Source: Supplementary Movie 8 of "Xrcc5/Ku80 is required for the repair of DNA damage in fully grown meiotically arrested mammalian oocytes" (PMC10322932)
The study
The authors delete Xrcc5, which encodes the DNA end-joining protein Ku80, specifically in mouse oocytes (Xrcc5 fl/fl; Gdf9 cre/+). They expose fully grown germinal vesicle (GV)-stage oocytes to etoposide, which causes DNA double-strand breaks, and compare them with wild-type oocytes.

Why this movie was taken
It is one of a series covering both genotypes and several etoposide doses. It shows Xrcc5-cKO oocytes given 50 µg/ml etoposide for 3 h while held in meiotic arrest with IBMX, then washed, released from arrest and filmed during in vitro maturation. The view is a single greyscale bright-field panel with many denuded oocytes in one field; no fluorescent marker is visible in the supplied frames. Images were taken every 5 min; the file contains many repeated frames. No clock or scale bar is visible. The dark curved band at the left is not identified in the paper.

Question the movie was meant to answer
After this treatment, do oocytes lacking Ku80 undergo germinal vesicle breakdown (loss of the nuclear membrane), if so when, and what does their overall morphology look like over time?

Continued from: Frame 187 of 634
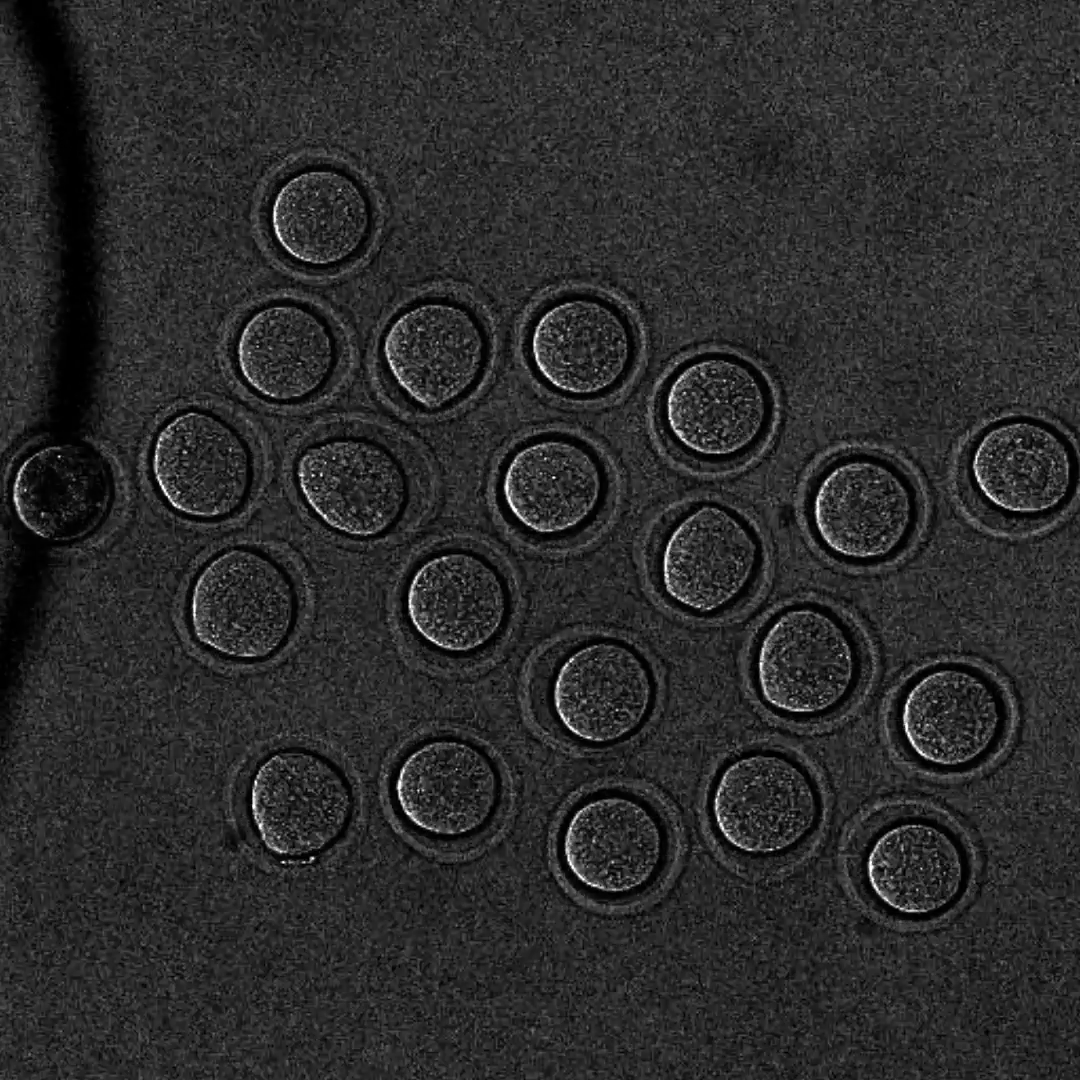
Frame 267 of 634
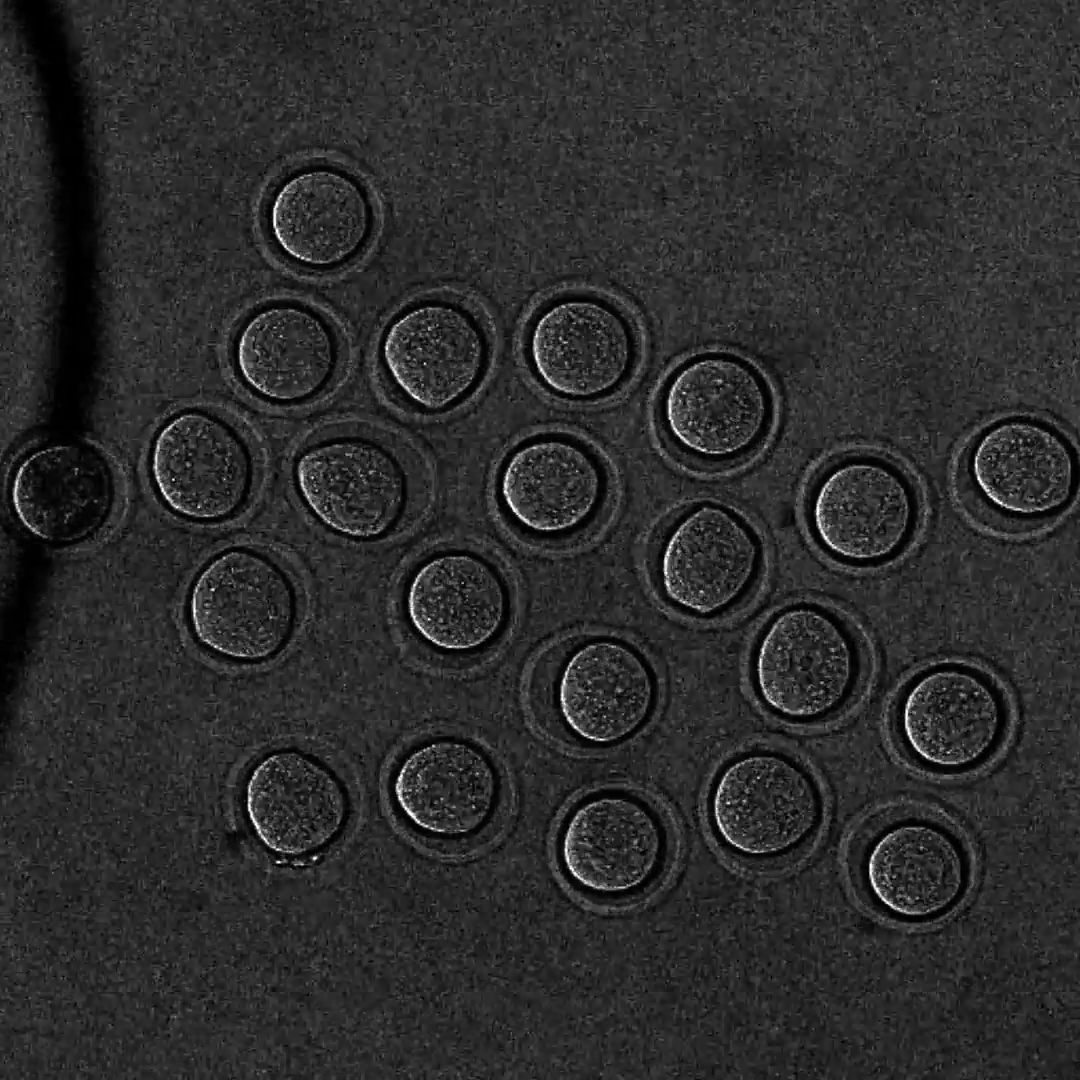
The oocytes have probably settled into prometaphase I: no compact nucleolus returns in any of them, which strengthens the case for near-complete germinal vesicle breakdown and sustained CDK1 activity. Spindle assembly around the condensed chromosomes should take hours at this stage in mouse oocytes, and filming has run for only about five and a quarter hours, so the absence of polar bodies is not yet evidence that broken chromosomes are blocking anaphase.

The visible change is modest remodelling of size and shape. Most oocytes are shrinking very slightly inside zonae that hold their size, by about 1% in diameter over this interval; untreated oocytes filmed separately do the same, so it need not reflect damage. One oocyte below the group's centre also narrows gradually into an oval, widening the perivitelline space on one side. Cortical actin tension could do this, as could rolling of an already asymmetric cell. A lower-row neighbour develops a blunt corner, while the pointed cells keep their shapes.

The lower-left oocyte becomes rounder and the small bodies stay below its edge, favouring debris or shed material over progressive blebbing. No oocyte fragments or collapses.

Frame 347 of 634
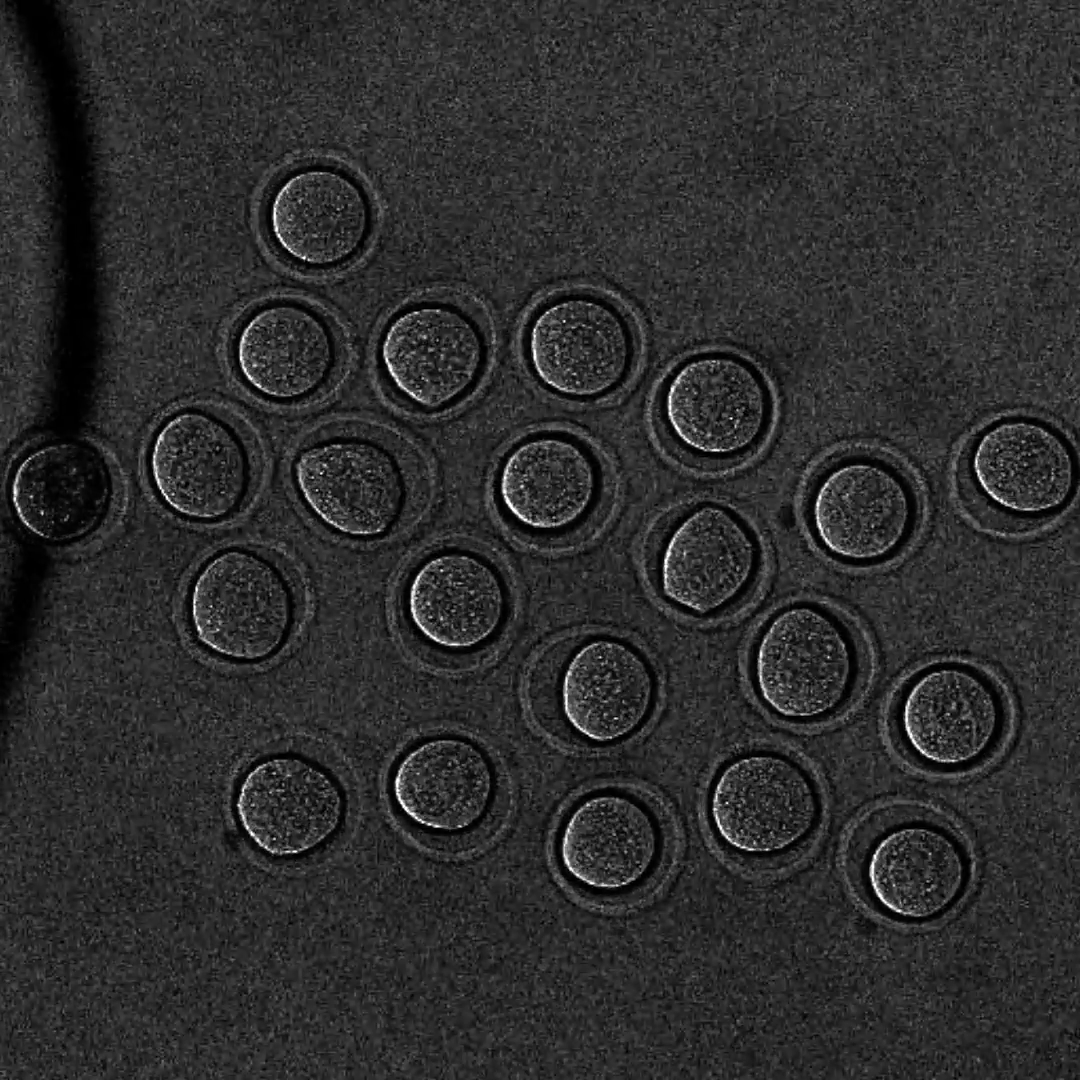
The oocytes appear to be holding in meiosis I: no compact nucleolus re-forms and no polar body emerges. CDK1 activity has therefore probably stayed high since breakdown, while bivalents are captured and aligned. At under seven hours of filming this is normal; untreated oocytes filmed separately have no polar bodies yet either.

A new internal structure appears in the central oocyte: a broad ring, roughly 35–40 µm across, develops early in the interval and then stays, and a similar large central zone begins to show in a few other cells. It is far too wide for a nucleolus, and it also forms in untreated oocytes. It probably outlines the organelles that gather around the meiosis I spindle, where other work finds a layer of vesicles and then mitochondria (PMC6959240), although bright-field alone cannot identify it.

Shape changes are slow and small. The oval cell below the group's centre narrows slightly further, and the left-hand cell and the pointed right-of-centre cell each show a sharper lower corner, consistent with uneven cortical tension or slight rolling.

The lower-left oocyte becomes broader, and the bodies beneath it vanish late in the interval. They lay near the zona's outer edge, so they were more likely attached debris than cortical blebs. No cell fragments or collapses.

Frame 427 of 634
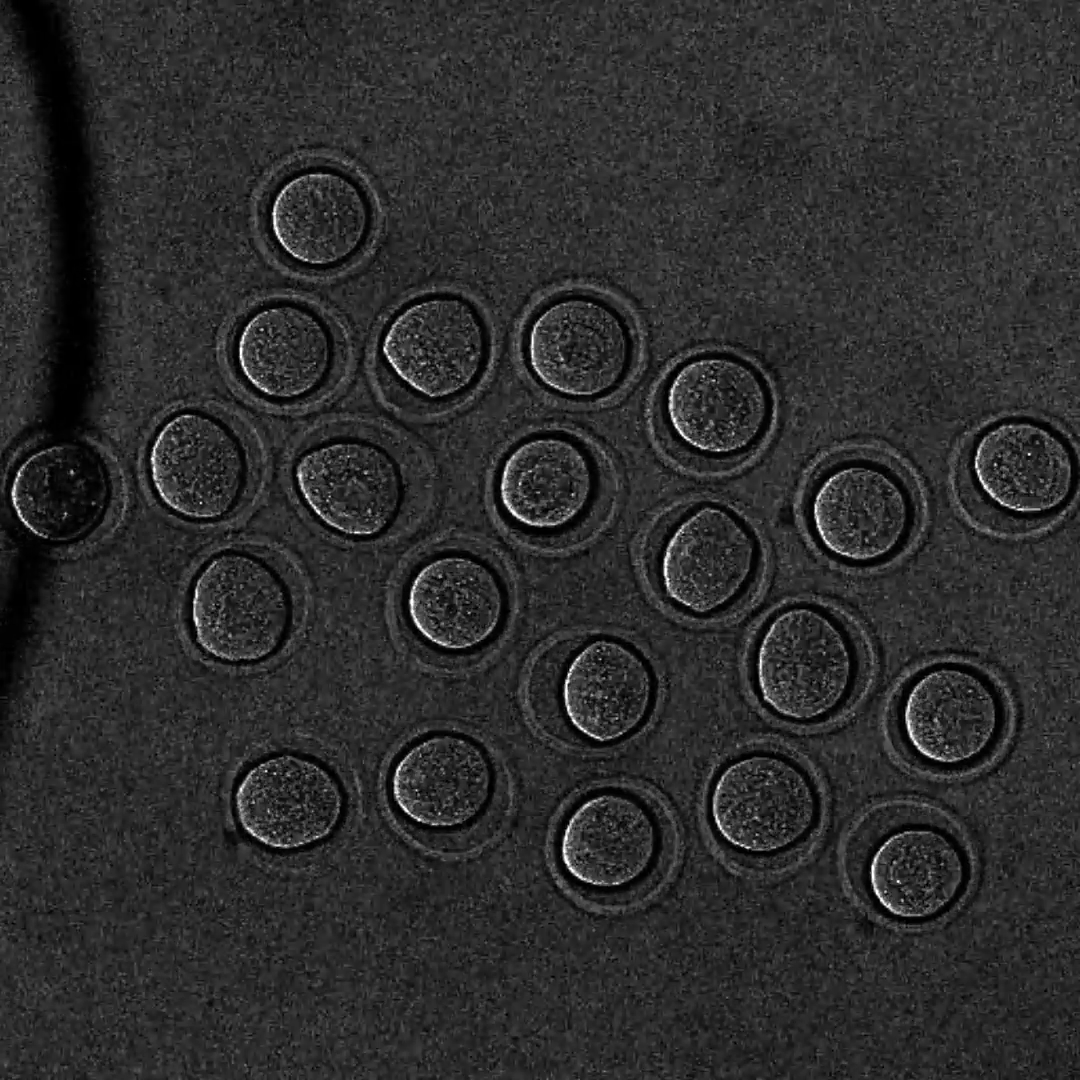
The oocytes probably remain in meiosis I, with no compact nucleolus re-forming and no polar body emerging. The broad ring in the central cell persists for most of the interval before shrinking, and comparable zones are now clear in an upper-row cell, the lowest cell and the right-of-centre pointed cell. In one right-hand oocyte the zone is bounded by two nearly parallel lines, giving a barrel outline. A lasting ring or barrel is what the organelle layer around a meiosis I spindle might look like from different angles, so these oocytes have probably built spindles despite their damage; a spindle label would be needed to confirm it.

The clearest movement is in cell shape. In the upper oocyte with one pointed end, a second corner appears on its left side while the lower point is still there. The lower point then softens and the side corner dominates. Shifting cortical actomyosin tension could move the deformation around the surface, but slow rolling of an asymmetric cell could give the same view. The oval cell below the group's centre gains a sharper lower tip, whereas the left-hand cell loses some of its lower corner, so the distortions are not simply worsening.

No cell fragments or collapses. At just over eight hours of filming, a delay in anaphase still cannot be judged.

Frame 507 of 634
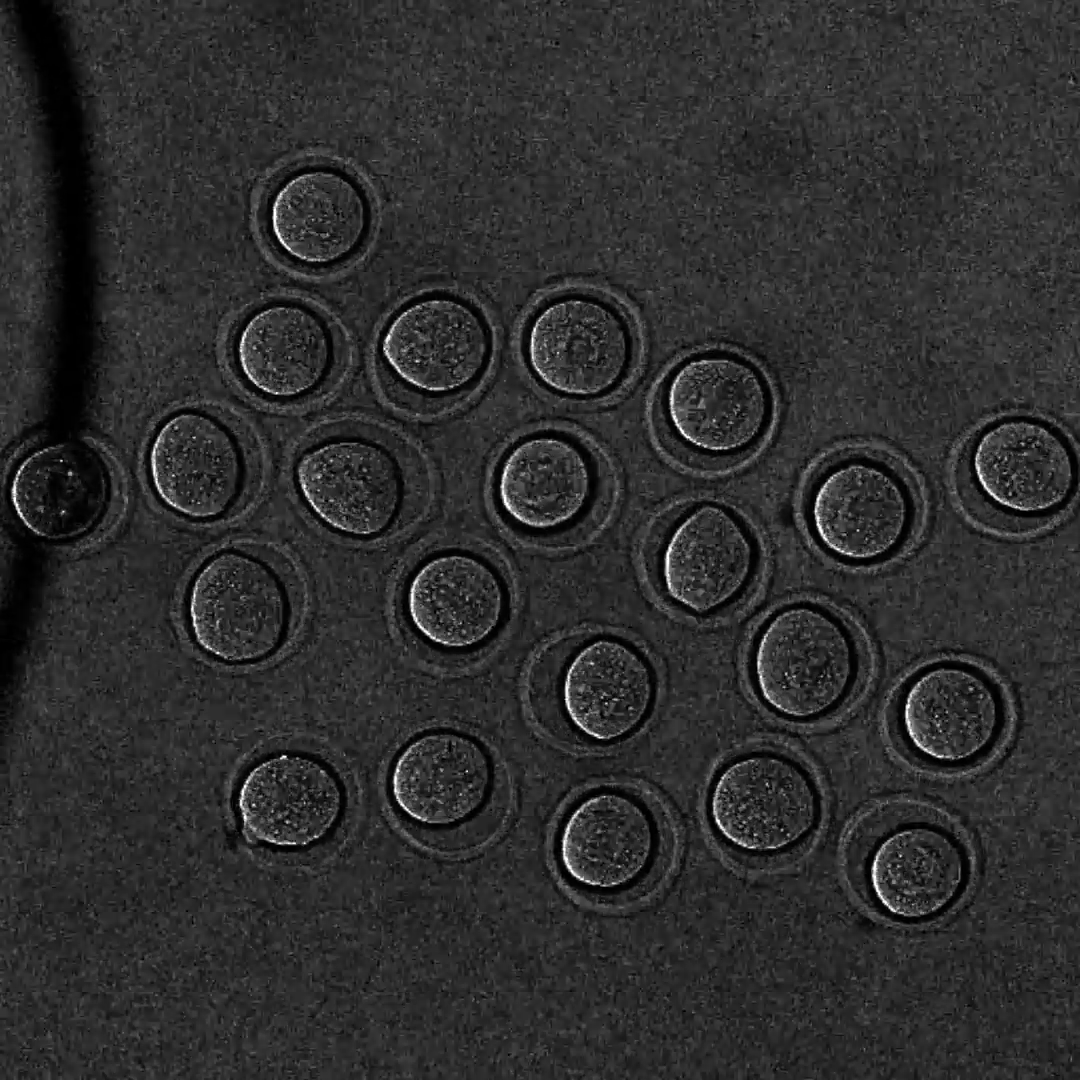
The oocytes probably remain in meiosis I, with no compact nucleolus re-formed, but the lower-left cell now shows the first localised surface change that could matter. Late in the interval a small protrusion appears at its lower-left edge and persists, apparently continuous with the cell surface. It could be the start of first polar body extrusion, which would mean APC/C activation and chromosome separation, but a cortical bleb or debris is at least as plausible. This cell had edge bumps earlier, debris lies beside it, and no separate, rounded polar body is visible. The timing does not decide it: filming has reached about ten hours, when the first polar bodies appear in untreated oocytes filmed separately.

Elsewhere, cortical distortions relax in some cells and sharpen in others. The upper pointed oocyte loses its lower point and becomes egg-shaped around the blunt left corner, and the oval cell below the group's centre loses its sharp lower tip. The right-of-centre cell becomes more lemon-shaped. This mixture suggests varying cortical tension or slow rolling rather than progressive collapse. No cell fragments.

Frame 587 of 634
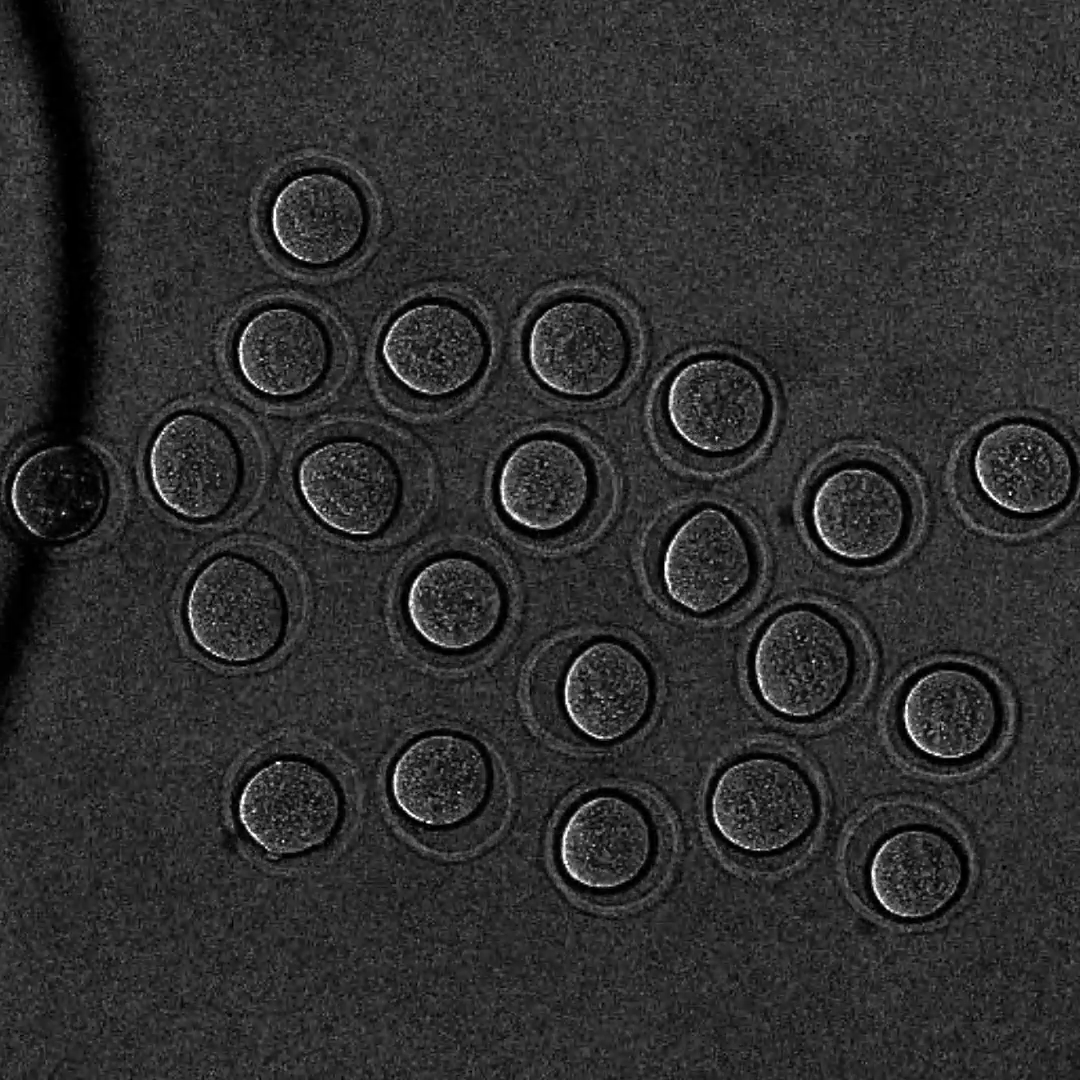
The oocytes still give no sign of completing meiosis I, and by now that absence carries weight. About eleven and a half hours have been filmed, and in untreated oocytes of both genotypes, filmed separately, nearly half have formed clear polar bodies by this point. None of these 22 has. Other work finds that etoposide holds mouse oocytes in meiosis I through the spindle checkpoint (PMC4667640), so a damage-induced block is the likely reading, although nothing here reports checkpoint activity.

The lower-left cell's protrusion looks less like a polar body in formation. It stays small and never pinches off as a separate, rounded cell. It travels gradually from the lower left to the bottom of the cell, while the debris outside keeps its place, so the oocyte has probably rolled within its zona, carrying a cortical bleb with it. Polar body extrusion should instead enlarge the protrusion and constrict it around half the chromosomes.

Elsewhere, the right-of-centre cell loses its lower point and becomes teardrop-shaped, so its lemon shape was not a step toward collapse. Other distortions persist or soften, as expected from changing cortical tension or slight rolling. No cell fragments.

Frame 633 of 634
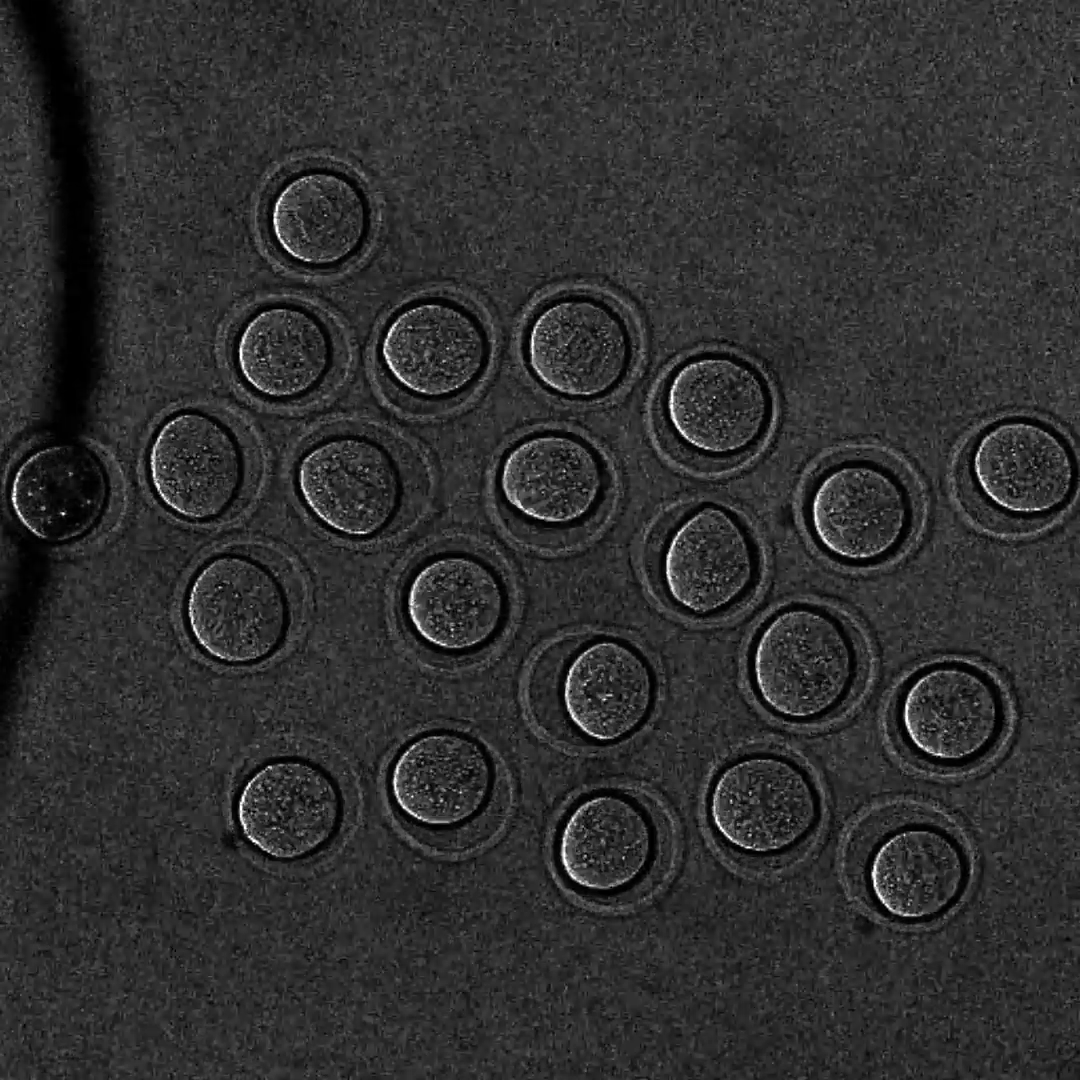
The oocytes finish the movie still probably in meiosis I, after about 12.3 hours: no compact nucleolus re-forms and no polar body is visible, whereas about two-thirds of untreated oocytes filmed separately have one by this time. Wild-type oocytes given the same etoposide also form none, so the block in this division probably comes from the damage and does not require losing Ku80. The lower-left cell's protrusion shrinks early in the interval and its edge is smooth by the end, so a retracted bleb is likelier than a developing polar body, though rolling could hide it.

The central oocyte changes abruptly in the very last image. Within five minutes it goes from round to a broad oval, opening the perivitelline space below it. Cortical tension shifting before anaphase could do this, but so could an asymmetric cell rolling; no cleavage furrow is visible, and filming stops before it can be followed.

Overall, these Ku80-deficient oocytes probably underwent germinal vesicle breakdown despite etoposide, at staggered times, so their damage did not lastingly block CDK1 activation. They stay unfragmented, with only modest distortion. Chromosome and spindle labels are needed to show what holds them before anaphase.

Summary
Fully grown oocytes stay in prophase I while high cAMP and PKA restrain CDK1. IBMX washout lets cAMP fall, and rising CDK1–cyclin B activity disassembles the nucleolus and nuclear envelope. Etoposide breaks the DNA, and without Ku80 end joining should be impaired.

Twenty-two Ku80-deficient oocytes were filmed. The file holds 149 different images, about 12.3 hours at one every 5 minutes. Through frame 41 (50 minutes) most kept a compact nucleolus, and losses were often reversible. The first lasting losses came at about 50–75 minutes, and most others followed by 110 minutes (before frame 105). Three late cells lost theirs at about 150, 185 and 200 minutes. None re-formed, so germinal vesicle breakdown was probably near-complete but staggered.

From frame 187 to frame 633 the cells probably stayed in meiosis I. Broad rings or barrel-shaped zones, probably organelles around the spindle, lasted for hours in several. The cells shrank slightly, changed shape modestly, did not fragment and formed no polar body.

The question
Largely answered. These oocytes very probably do undergo breakdown, at a median of about 85 minutes of filming in the 19 that could be scored, so this damage does not impose a lasting prophase block. Frames 1 and 27 show compact nucleoli in most cells, frame 67 in about half, frame 105 in only two or three, and frames 187 and 633 in none. The evidence is nucleolar loss, because the envelope is unresolved; a few oocytes could not be scored, and the delay between washout and filming is unknown.

In the companion movies the median is about 45 minutes for untreated oocytes of both genotypes and about 55 minutes for wild-type oocytes given the same dose. Breakdown may therefore be modestly later here, but this rests on one field per condition. Earlier work in other oocytes found that damage shifts breakdown by 10 minutes at most (PMC4659839).

Morphologically, the cells begin mostly round; some become angular or oval, and none fragments or collapses. No polar body forms in any, nor in the treated wild-type oocytes, while about two-thirds of untreated oocytes have one by the same time. The block in meiosis I thus follows the damage and does not need Ku80 loss.

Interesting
1. Breakdown is staggered, with three oocytes keeping a nucleolus well after their neighbours. Late cells also occur in the untreated Ku80-deficient and treated wild-type movies, so neither etoposide nor losing Ku80 is needed for them; slower cyclin B build-up may be enough. A CDK1 activity reporter, followed by γH2AX staining of the same cells, would test whether late cells also carry more damage.

2. Some nucleoli move before breakdown, by about 12 µm in five minutes in one cell and 7 µm in another just before its nucleolus vanished. Actin-driven nuclear movement could be involved, or the nucleolus may move inside a still nucleus. The movement is well supported in these two cells. Labelling lamin and chromatin, with and without actin inhibition, would separate these.

3. Oocytes probably build spindles but do not divide. In other work etoposide-damaged oocytes stop in meiosis I through the spindle checkpoint (PMC4667640, PMC4659839), which fits but is not reported here. The pointed or oval shapes and slight shrinkage also occur in untreated oocytes, so they are poor signs of damage. Spindle and chromosome labels, with checkpoint inhibition in both genotypes, would test whether lifting the checkpoint lets these cells divide with broken chromosomes.

